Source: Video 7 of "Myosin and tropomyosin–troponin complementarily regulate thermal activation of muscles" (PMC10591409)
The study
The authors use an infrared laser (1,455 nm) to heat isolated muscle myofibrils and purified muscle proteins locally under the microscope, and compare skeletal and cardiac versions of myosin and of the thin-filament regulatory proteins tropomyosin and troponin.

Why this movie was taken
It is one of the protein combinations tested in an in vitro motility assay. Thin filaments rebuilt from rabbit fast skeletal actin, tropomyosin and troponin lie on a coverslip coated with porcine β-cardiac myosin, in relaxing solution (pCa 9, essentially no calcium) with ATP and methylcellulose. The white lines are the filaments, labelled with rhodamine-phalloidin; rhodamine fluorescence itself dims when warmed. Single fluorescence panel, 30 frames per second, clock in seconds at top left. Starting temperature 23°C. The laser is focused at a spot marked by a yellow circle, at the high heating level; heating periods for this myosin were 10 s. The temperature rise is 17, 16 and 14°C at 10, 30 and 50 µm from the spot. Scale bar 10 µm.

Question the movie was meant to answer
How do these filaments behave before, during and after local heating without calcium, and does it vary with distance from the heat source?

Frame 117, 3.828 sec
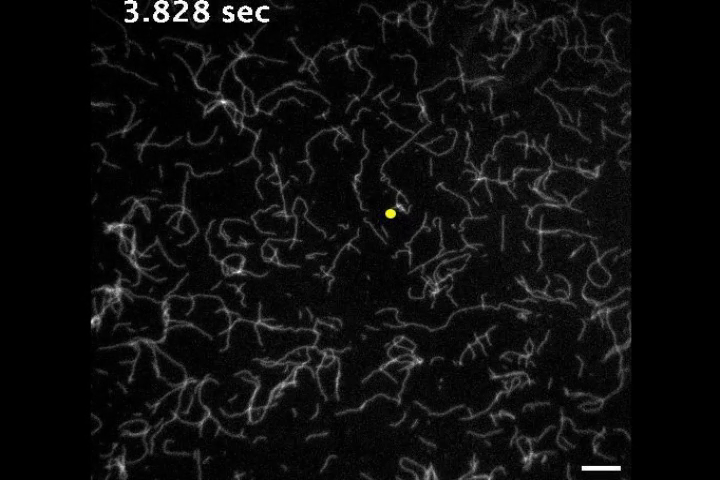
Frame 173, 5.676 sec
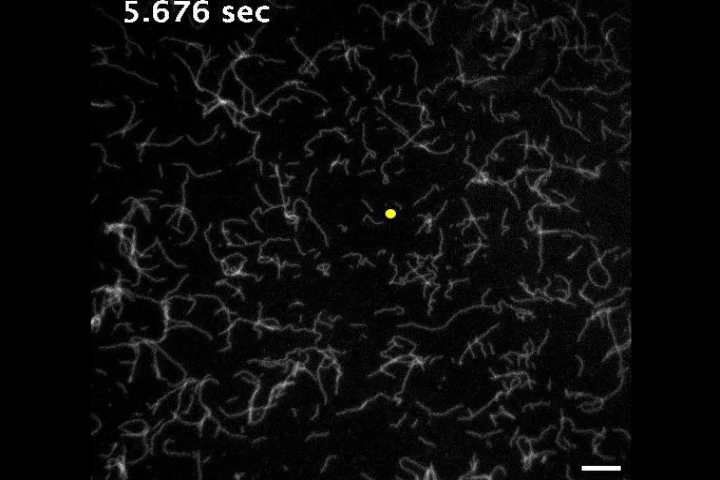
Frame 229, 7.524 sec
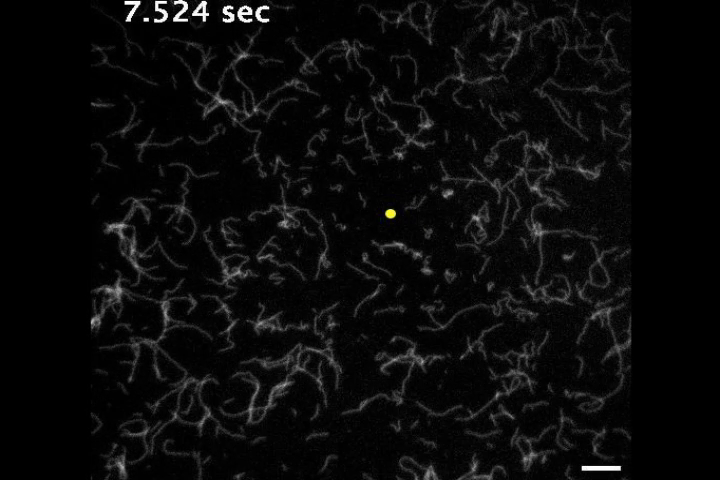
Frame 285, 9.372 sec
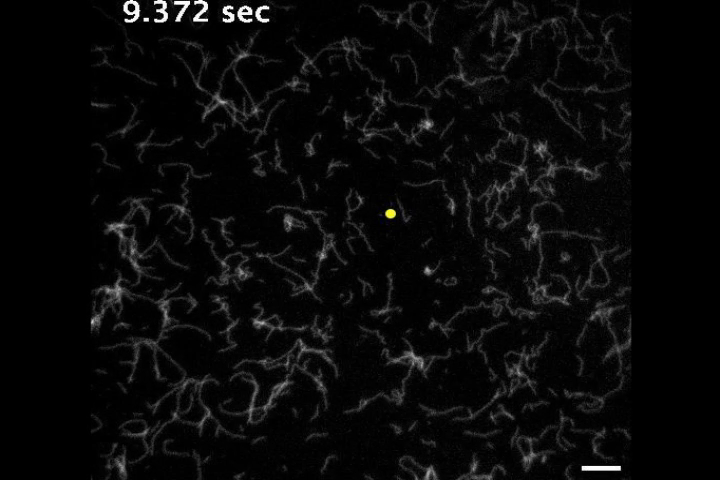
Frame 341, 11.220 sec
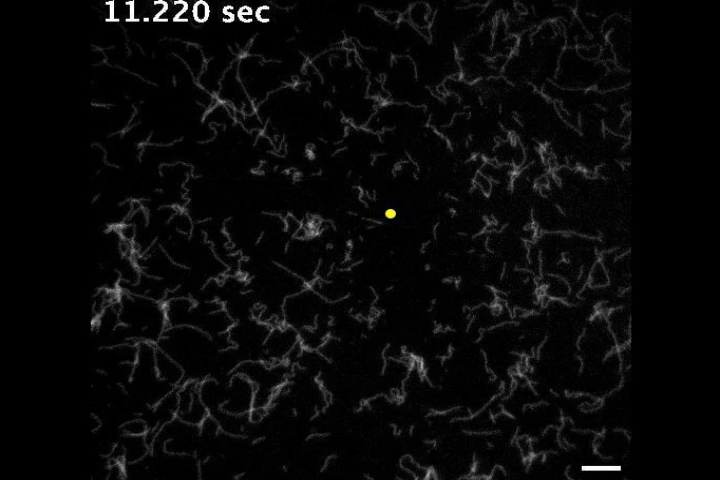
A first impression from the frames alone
Sharp spatial edge of calcium-free activation on a shallow temperature gradient. Seen: filaments within about 25 µm slide and break, those at 30-40 µm respond partly, and most isolated filaments beyond 50 µm keep their place for nearly 10 s. The background gives only 17°C versus 14°C of warming at 10 and 50 µm. In one interval (frames 173-229) the fraction of short filaments sliding fell strongly with distance while their speed hardly changed. That resembles recruitment of whole filaments more than graded slowing. Inference: tropomyosin-troponin on β-cardiac myosin may behave as a cooperative switch whose midpoint lies just under 40°C, with few motors available to hold it open.

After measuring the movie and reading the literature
Heat without calcium moves filaments mostly near laser
Warming muscle filaments without calcium set 39 of 42 tracked filaments moving near the laser and 7 of 32 far from it, but sliding speed also fell steeply with distance, and the paper already plots both effects against temperature.

Muscle thin filaments carry tropomyosin and troponin, which block myosin when calcium is absent. Heat can lift this block. The first reader saw filaments near the laser slide while those beyond 50 µm stayed put, and proposed an all-or-none switch just under 40°C.

Some tests could not be run. No movie varies laser power, calcium or motor density for this protein pair, and none shows bare actin on this myosin. What follows about temperature rests on skeletal-myosin movies and on the paper's plots.

The spatial pattern is real in this movie. By the paper's own criterion, 39 of 42 tracked segments within 30 µm moved, 36 of 50 at 30-50 µm, 18 of 35 at 50-70, 7 of 22 at 70-85 and 0 of 10 beyond, against 3 of 65 before heating. A stricter rate cut turns this slope into a step near 50-55 µm, so the sharpness depends on what is called moving.

Constant speed mostly fails. Speed falls from 3.8 µm/s beside the spot to about 0.2 at 60-70 µm. It falls with distance in four snapshots from frame 170 to 320, though not in the one at frame 110, where only 16 filaments moved. There is no clean gap between stopped and moving filaments.

On skeletal myosin, 17 of 20 filaments beyond 50 µm moved at high power, 11 of 25 at medium power and 0 of 14 at low power; with calcium all moved. That fits a temperature threshold rather than a fixed distance.

The paper already has this. Figure S3B and Table S7 plot the mobile fraction for exactly this pair, half moving at 34.1°C. Figure 3 and Tables S4-S6 plot speed, with a tenfold-degree factor of 30 without calcium, 2.6 with it, and 3.5 for bare actin. My fractions are lower than theirs at the same nominal temperature, for example 0.50 at 35.8°C against 78% at 36°C. A gradient slightly steeper than stated, or a less active field, could explain this; I cannot tell which. Cooperativity and scarce motors remain untested. Skeletal myosin gives an equally steep transition.

One residue is in time. Near the spot, median speed rises from about 0.4 to 5 µm/s over 6-7 s of heating, in this movie only. But single tracks gain only 1.18-fold (28 tracks, p=0.08), so a change in which filaments are sampled is the safer reading. I give 12% to a slow release of the block.

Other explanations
1. Whole-filament recruitment at constant running speed: 8%. For: at 1.6 s the fraction falls with distance and speed does not (n=16 movers); strict cut gives a step. Against: 4 of 4 later snapshots show speed falling; no clean gap. It could hold briefly at onset.
2. True gradient steeper than stated: 10% as main cause, likely a contributor. For: filament dimming at 40-50 µm is about 0.70 of that at 3-10 µm (0.211/0.301) against roughly 0.8 stated; my far fractions are lower than the paper's. Against: still a shallow gradient, and calcium-activated filaments in V5 stay at 18-21 µm/s (but that motility has Q10 only 1.2, a check, so V5 is a weak thermometer).
3. Position-dependent tethering, motor density, or tracking: 7%. For: networks, small n, one field; near-spot V8 mobility is 46/55, not 100%. Against: present on both sides of the spot, in both length classes, and low-power V4 gives 3/40 with the same method.
4. Dimming or bleaching hiding far motion: under 2%; far filaments are brighter during heating.
(Percentages overlap because 2 and 3 can add to the main explanation.)

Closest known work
PMC10591409 (source, opened): same movie, same two quantities against temperature, with F-actin and pCa 5 controls; differs only in not plotting distance and not claiming a switch. Nothing of the finding is left as new. PMC7179743 (opened): review of calcium-independent thermal activation, partial Tn-Tm dissociation as mechanism; no fraction-versus-distance analysis in the passages read. PMC4303648 (opened): percentage motile and speed of regulated filaments against calcium, and cooperative opening by two heads; variable is calcium, not heat. Ishii et al. 2019a (cited by the source) did not come up in searches and was not opened.

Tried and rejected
Edge fixed by distance: rejected on skeletal myosin by V2/V3/V4, untestable on β-cardiac myosin. Constant running speed: rejected at 4 of 5 snapshots, not at 1.6 s. Gap between stopped and moving: not seen. Filament length as cause of the speed decline: rejected. Short observation time as sole cause of fractions below the paper's: not supported in the main movie (15/28 at 50-85 µm even for 4-10 s tracks). Dimming as an absolute thermometer: rejected, bleaching and black-level clipping are mixed in. Far-field stop-go analysis at 0.3 s: rejected, too noisy. No repeated frames and no saturated filaments in the main movie.

